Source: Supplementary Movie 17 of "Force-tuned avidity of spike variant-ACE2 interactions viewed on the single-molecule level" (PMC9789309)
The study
The authors use high-speed atomic force microscopy (AFM), single-molecule force spectroscopy and molecular dynamics simulations to study Spike trimers from different variants and their binding to ACE2.

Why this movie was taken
It is one of a set (Movies 14-19) of single Delta or Omicron (B.1.1.529) Spike trimers, used to measure movement of the receptor-binding domains (RBDs). From the order this is probably Omicron, but the caption does not say. The recombinant protein, made in HEK cells, lies on mica in buffer, apparently without ACE2. There is no fluorescent marker; brighter colour should mean greater height. Left: AFM image. Right: the same image with tracks accumulating over time. The authors hand-tracked the RBDs, stalk and Spike centre after drift correction; red, green and cyan are probably the three RBDs and dark blue the centre, but no colour key is given. The clock runs from 0 to 63.655 s, about 0.44 s per frame over 146 frames. Scale bar 20 nm.

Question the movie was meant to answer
How far, and in what directions, do the parts of a single variant Spike trimer move over time?

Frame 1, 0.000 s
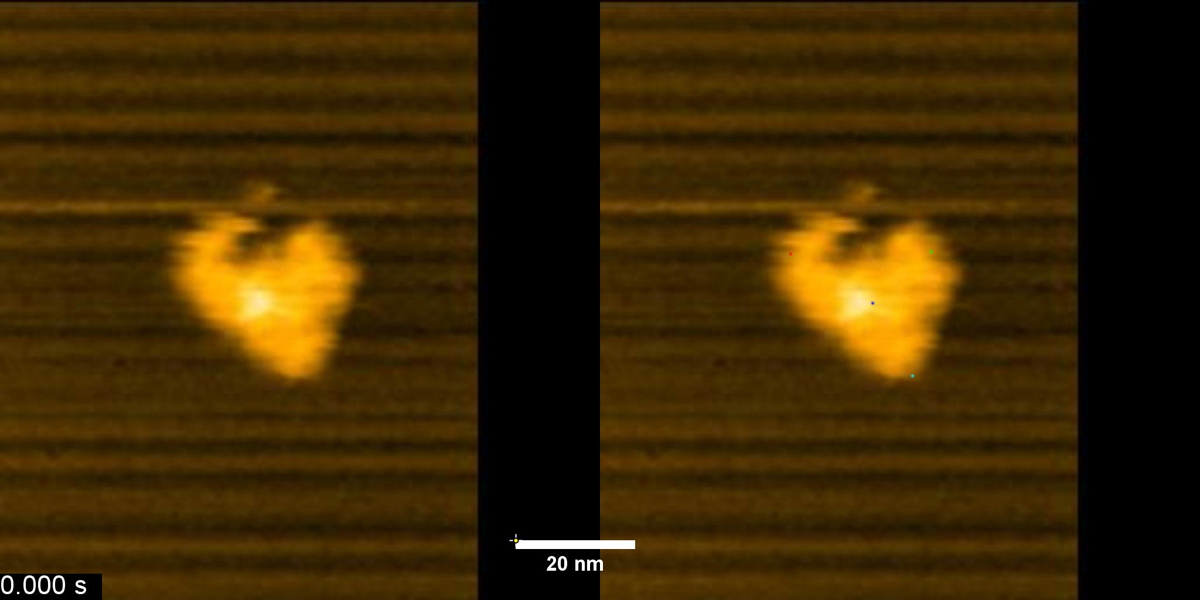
The Spike trimer is the glycoprotein SARS-CoV-2 uses to enter cells. In each of its three protomers, S1 carries the receptor-binding domain (RBD) at the membrane-distal end, while S2 forms the central core and stalk that drive membrane fusion. From structural work, each RBD hinges between "down", with its ACE2-binding surface largely buried, and "up", where it can bind; ACE2 binding then favours S1 shedding and S2 refolding. With apparently no ACE2 present, this experiment probes the motion the trimer has on its own, driven by thermal energy, though mica contact and the scanning tip may restrain or push it.

At the start, the single trimer lies adsorbed as one connected, three-lobed particle, about 30 nm across, broader than the Spike head in cryo-EM structures, partly because the tip widens it and perhaps because the lobes are splayed. The starting track marks sit on the three lobes, so these are probably the RBD-bearing arms, with the fourth near the tallest, central part. A deep cleft separates two arms, suggesting they are spread apart, but height alone cannot say which RBDs are up. A faint, low patch beyond the cleft could be a flexible segment, perhaps stalk, or loose material. One frame cannot yet show motion.

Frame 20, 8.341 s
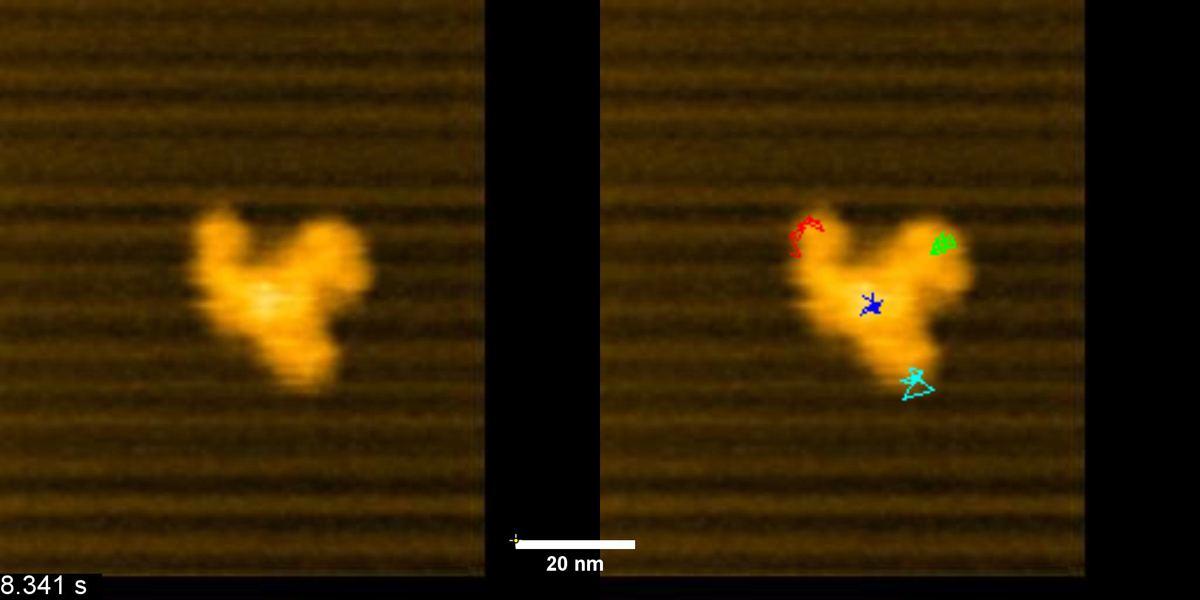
The trimer opens into three well-separated arms while its core holds them together, so S1 seems flexible around a comparatively fixed S2. Most of this happens within the first 1.3 s: the ragged arm beside the cleft becomes a narrow finger, and a notch opens between the other two arms. The notch partly fills at 3.1-3.5 s and opens again, so the opening is not rigid.

After that, the arms mostly fluctuate. The red-tracked RBD goes furthest, about 7 nm outward along its arm and then toward the cleft, without returning. The cyan one makes early swings of roughly 5 nm, then stays closer to home. The green one stays within about 4 nm, similar to the core's own scatter, so its motion is hardly distinguishable from tracking error; shifts of the whole trimer by 1-2 nm between scans follow the image border and are alignment. Free tethered domains would jiggle far faster than one scan, so mica probably holds the arms and releases them intermittently, perhaps with tip pushing. RBD up-down switching is slower: in single-molecule FRET of other Spike ectodomains each state lasts about 0.3-0.6 s (PMC8963877), close to one scan here, so it could contribute.

The faint patch is gone in the second scan, so it was probably loose material or an arm caught moving mid-scan rather than a stable stalk. A bump on the flank between the red and cyan arms comes and goes; its identity is unclear.

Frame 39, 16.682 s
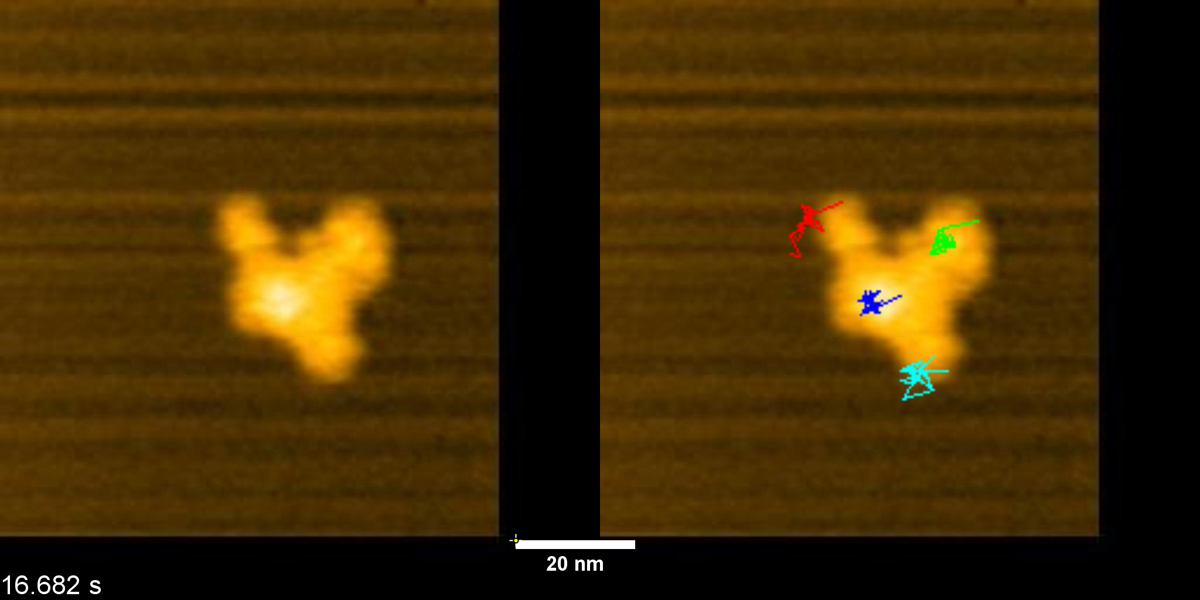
The trimer keeps its three-armed form, but the side between the green- and cyan-tracked RBD arms is loose. The cyan arm broadens by about 11 s. At 12.3 s a ragged, low mass fills the notch beside it. At 12.7-13.2 s the arm becomes a thin neck with a small lobe at its end, at 13.6 s it is a broad wedge again, and the notch is open by 14 s. It frays toward the green arm once more at 14.5-14.9 s and is slim by 15.4 s. The end lobe on a neck suggests a folded domain on a flexible connection. The streaky edge suggests a segment moving faster than one scan, probably part of S1 swinging or briefly detaching from mica, with tip pushing also possible. The red arm stays a narrow finger.

The tallest material gathers into a compact peak near the base of the red arm from about 12 s. This could be S2 settling or an S1 domain rising above it; height alone cannot separate these.

Near the end, all four tracks jump the same way as the trimer shifts nearly 6 nm, exactly with the image border, so this is drift correction rather than RBD motion.

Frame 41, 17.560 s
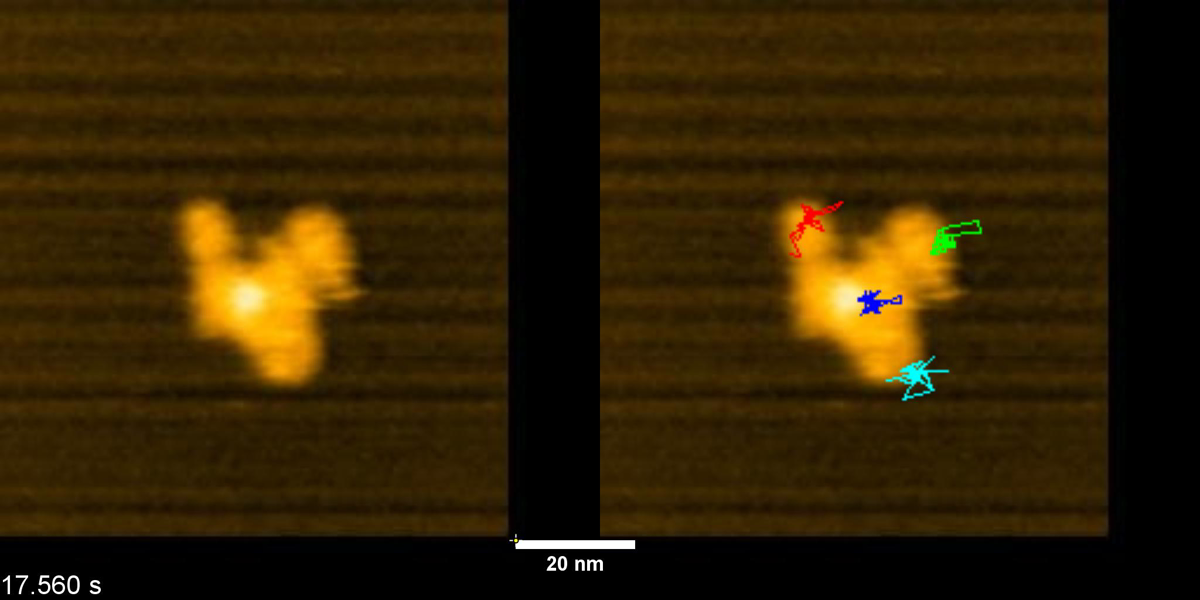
The flank between the green- and cyan-tracked RBD arms is loose again, while the red arm stays a stable finger. At 17.1 s the green arm's lower edge becomes ragged and the tall material briefly spreads from the peak toward this arm. By 17.6 s the peak is compact again, thin streaks run off the green arm into the notch, and the cyan arm is broader. Streaks along the scan lines fit a segment, probably part of S1, moving while the tip crosses it, or being nudged by the tip. The brief spread of height could be an S1 domain shifting over the core, but one scan cannot establish that.

The whole trimer also shifts back by about 6 nm between the last two scans, all arms and core together, so this is not RBD hinging. The image border moves only about 2 nm, so the trimer has moved about 4 nm within the scanned area. It moved the same amount at 17.1 s, when the border compensated for it. Two equal steps fit steady drift, unevenly corrected, better than sliding on mica, though one isolated particle cannot exclude sliding.

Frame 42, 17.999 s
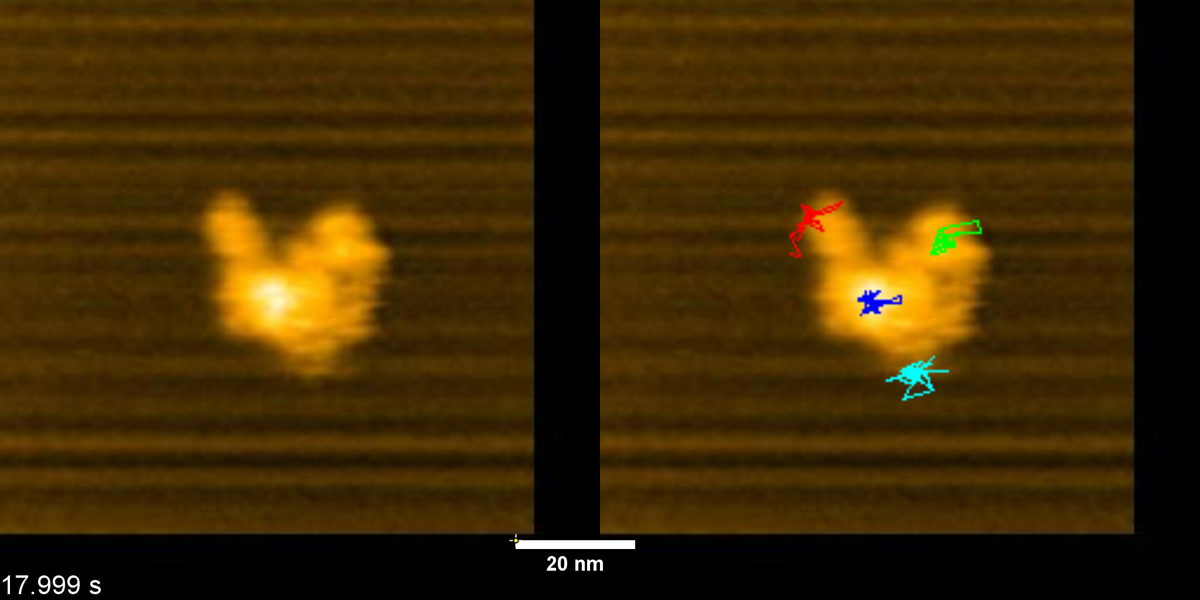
The side of the trimer between the green- and cyan-tracked RBD arms comes loose again, while the red arm and the core hold their shape. Within one scan the notch fills with a ragged mass, lower than the core and streaked along the scan lines. The cyan arm, rounded and well defined a moment ago, loses its clean outline and shrinks to a faint, frayed tip. Losing the arm as the notch fills suggests that much of the cyan arm swung toward the green arm, probably flicking between positions as the tip passed. A mobile segment of the green arm, or tip pushing after the arm came off the mica, would look similar. The resemblance to 12.3 s suggests a recurring weak spot in S1 attachment rather than a one-off rupture.

The peak stays compact, so S2 probably remains anchored. The roughly 4 nm shift of the whole trimer matches that of the image border, so this step is drift correction. The tracks barely change and do not capture the rearrangement.

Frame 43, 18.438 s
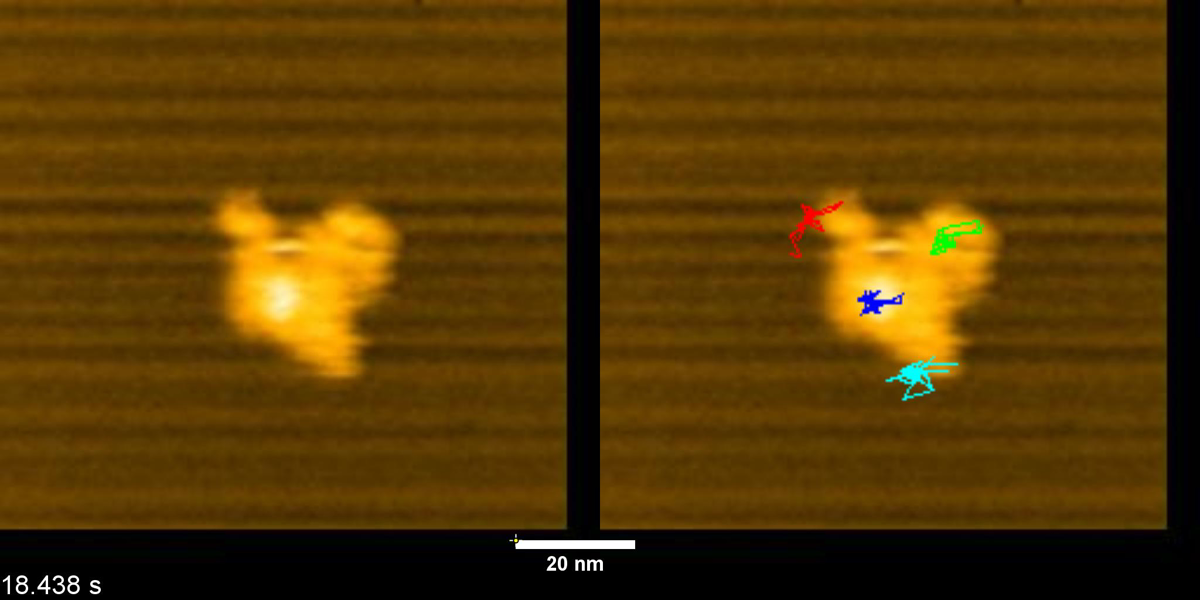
The looseness now reaches the cleft between the red- and green-tracked RBD arms, while the cyan arm re-forms. The red finger becomes a shorter knob pinched at its base, and the floor of the cleft fills by 3-4 nm, so the red arm is less fixed than I had described. A thin streak nearly as tall as the core crosses the filled cleft for only a few scan lines, perhaps 10 ms. An S1 segment probably lifted or flicked under the tip there, but tip-feedback error or pushing could look the same.

The cyan arm returns as a solid wedge, its end about 3 nm nearer the green arm relative to the core, and the notch between them partly reopens. This fits the suggested swing toward the green arm, now held again by mica, and its track extends that way.

The peak stays compact, consistent with an anchored S2. The image border jumps about 5 nm but the core moves only 1-2 nm, so drift correction mostly kept the trimer in place.

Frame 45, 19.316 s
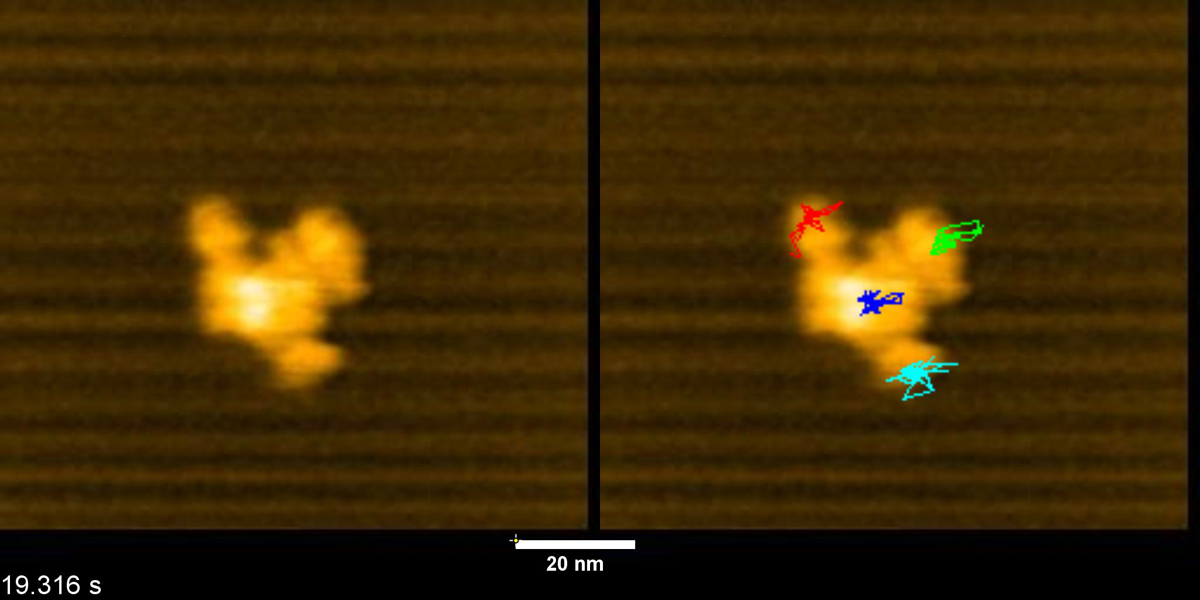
The trimer recovers its open, three-armed shape, so the last filling of both gaps was reversible and not S1 loss. By 18.9 s the tall streak is gone, the red-tracked arm is a finger again, and the notch between the green and cyan arms is clean. The cleft then deepens further by 19.3 s. The S1 segments probably settled back onto mica, or the tip simply stopped disturbing them.

The cyan arm holds its position at first, then its end moves back by 1.5-2 nm, away from the green arm relative to the core. Its base thins, leaving a distal lobe on a narrow neck, as at 13.2 s, as if a domain, perhaps the RBD, hangs on a flexible linker. The tall peak stretches toward the cleft, so the core is less constant than I implied, though tip error could contribute.

In the last scan the whole trimer shifts about 4 nm while the image border stays put, so this is not hinging. It is the fifth step of about 4 nm in the same direction within the scanned area since 17.1 s, so steady drift is likelier than sliding on mica. The tracks cannot show the return, because it falls on lines already drawn.

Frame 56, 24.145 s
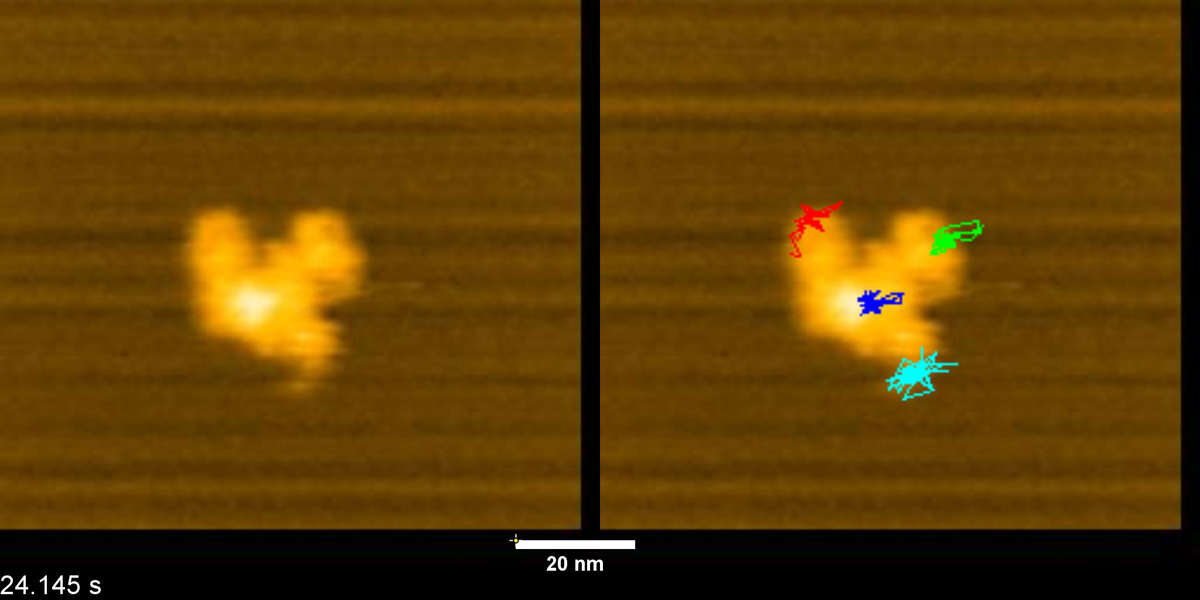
The cyan-tracked arm is now clearly the trimer's most mobile part, while the red and green arms stay in place, the red one only broadening. The cyan arm stretches into a narrow finger by 20.2 s, then breaks into separate scan-line streaks at 21.1 s, with a low patch about 17 nm from the core peak. It is a solid wedge again by 21.95 s, so it probably hopped between contacts on mica rather than being lost. It then points away from the green arm at 22.4 s, swings about 7 nm toward it by 23.3 s as the notch blurs, and ends as a slim, frayed hook. Tip pushing could contribute.

The authors also tracked the stalk, and so slender and mobile an arm could be that rather than an RBD arm, so my assignment of its motion to S1 was too confident; the stalk is known to be hinged. The peak stretches toward the green arm, then becomes compact again. The cyan track spreads mostly around its earlier range, understating these within-scan jumps.

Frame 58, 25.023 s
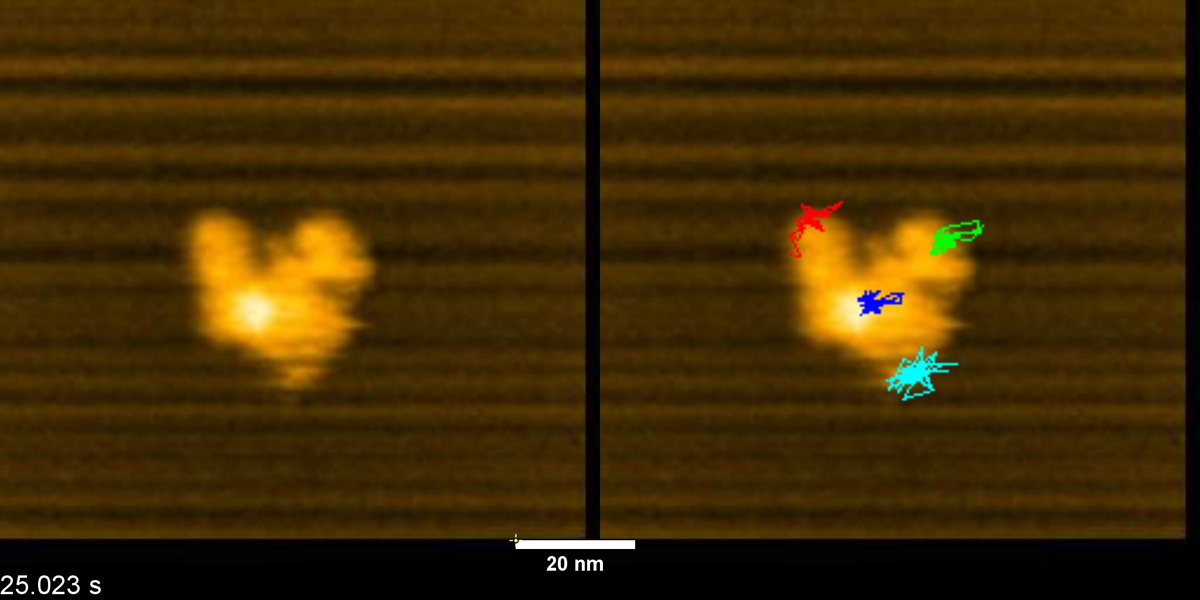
The cyan-tracked arm comes loose again and spreads sideways toward the green arm, while the rest of the trimer stays put. At 24.6 s the slim hook breaks into stacked scan-line streaks that blur the notch, with a faint low patch about 19 nm from the core peak, close to the reach seen at 21.1 s. By 25.0 s the patch is gone and the arm is a broad wedge with a short frayed end. Its base now extends 3-4 nm further into the notch, ending in a pointed streak.

A repeated, similar maximum reach fits a tethered segment, either an RBD-bearing arm or the stalk, swinging between weak contacts on mica and catching the tip at different positions. The tip may also be dragging it sideways along the scan lines.

The red and green arms keep their places and the cleft between them stays open. The peak becomes more compact; its roughly 1 nm shift is comparable to drift correction. The tracks barely register the spreading.

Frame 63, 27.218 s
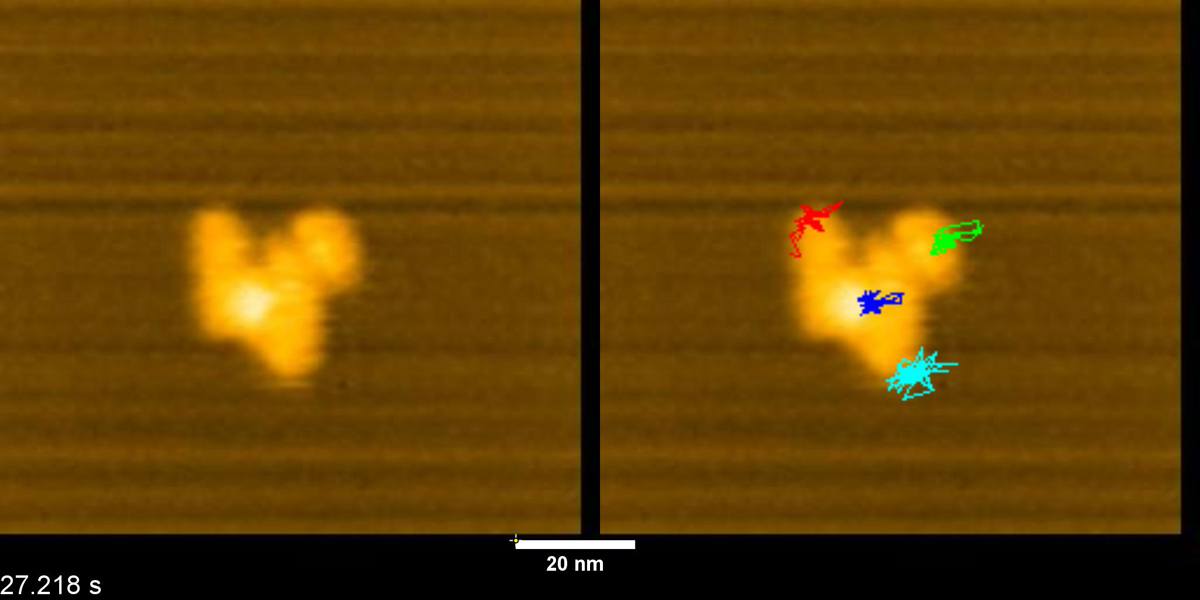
The trimer settles into a quieter, well-anchored state, with the cyan-tracked arm held in one place instead of spreading toward the green arm. By 25.5 s this arm is again a solid lobe and the notch beside it has reopened, within a single scan. Its end frays again at 26.3 s, bending slightly toward the green-arm side, but it is a smooth wedge by 26.8 s and stays so at 27.2 s, reaching about 14-15 nm from the core peak. Its attachment to the trimer therefore survived the spreading, and it has probably regained a firmer contact on mica, though less disturbance by the tip would look the same.

The red and green arms keep their places, and the green one ends as a rounder lobe. The peak's brief stretching at 25.9 s lies in a band that continues over bare mica, so it is probably a scan-line offset, not S1 or S2 moving. The tracks hardly grow, which fits this calmer phase.

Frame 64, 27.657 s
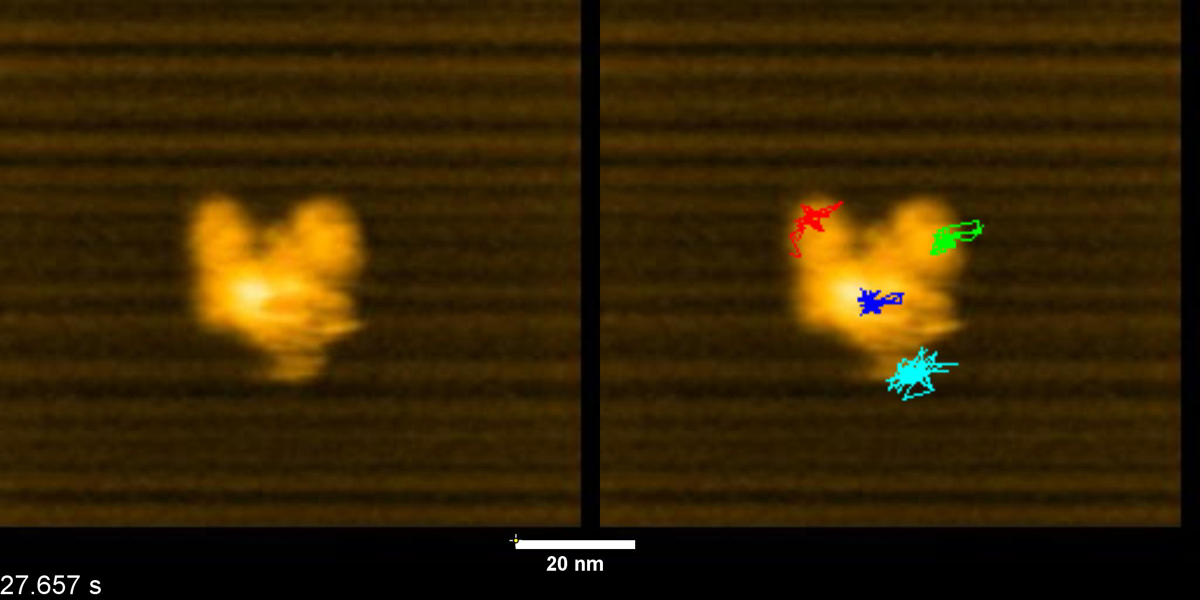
The quiet spell ends within one scan as the cyan-tracked arm comes loose again and swings toward the green arm. The notch between them, clean a moment ago, fills with separate streaks along the scan lines. The longest ends about 19 nm from the core peak, close to the reach seen at 24.6 s, while a low, frayed remnant marks the arm's old end, still about 15 nm out.

Material at both sites in one scan fits a tethered segment, an RBD-bearing arm or the stalk, switching between them within the tens of milliseconds the tip needs to cross this region. A loosened part of the green arm's flank, or the tip dragging the segment sideways, could look similar. The firmer hold on mica I inferred was therefore short-lived.

The red and green arms and the cleft between them persist, and the peak stays compact, so the core probably remains anchored. The trimer's 2 nm shift is mostly drift correction, and the tracks miss this swing.

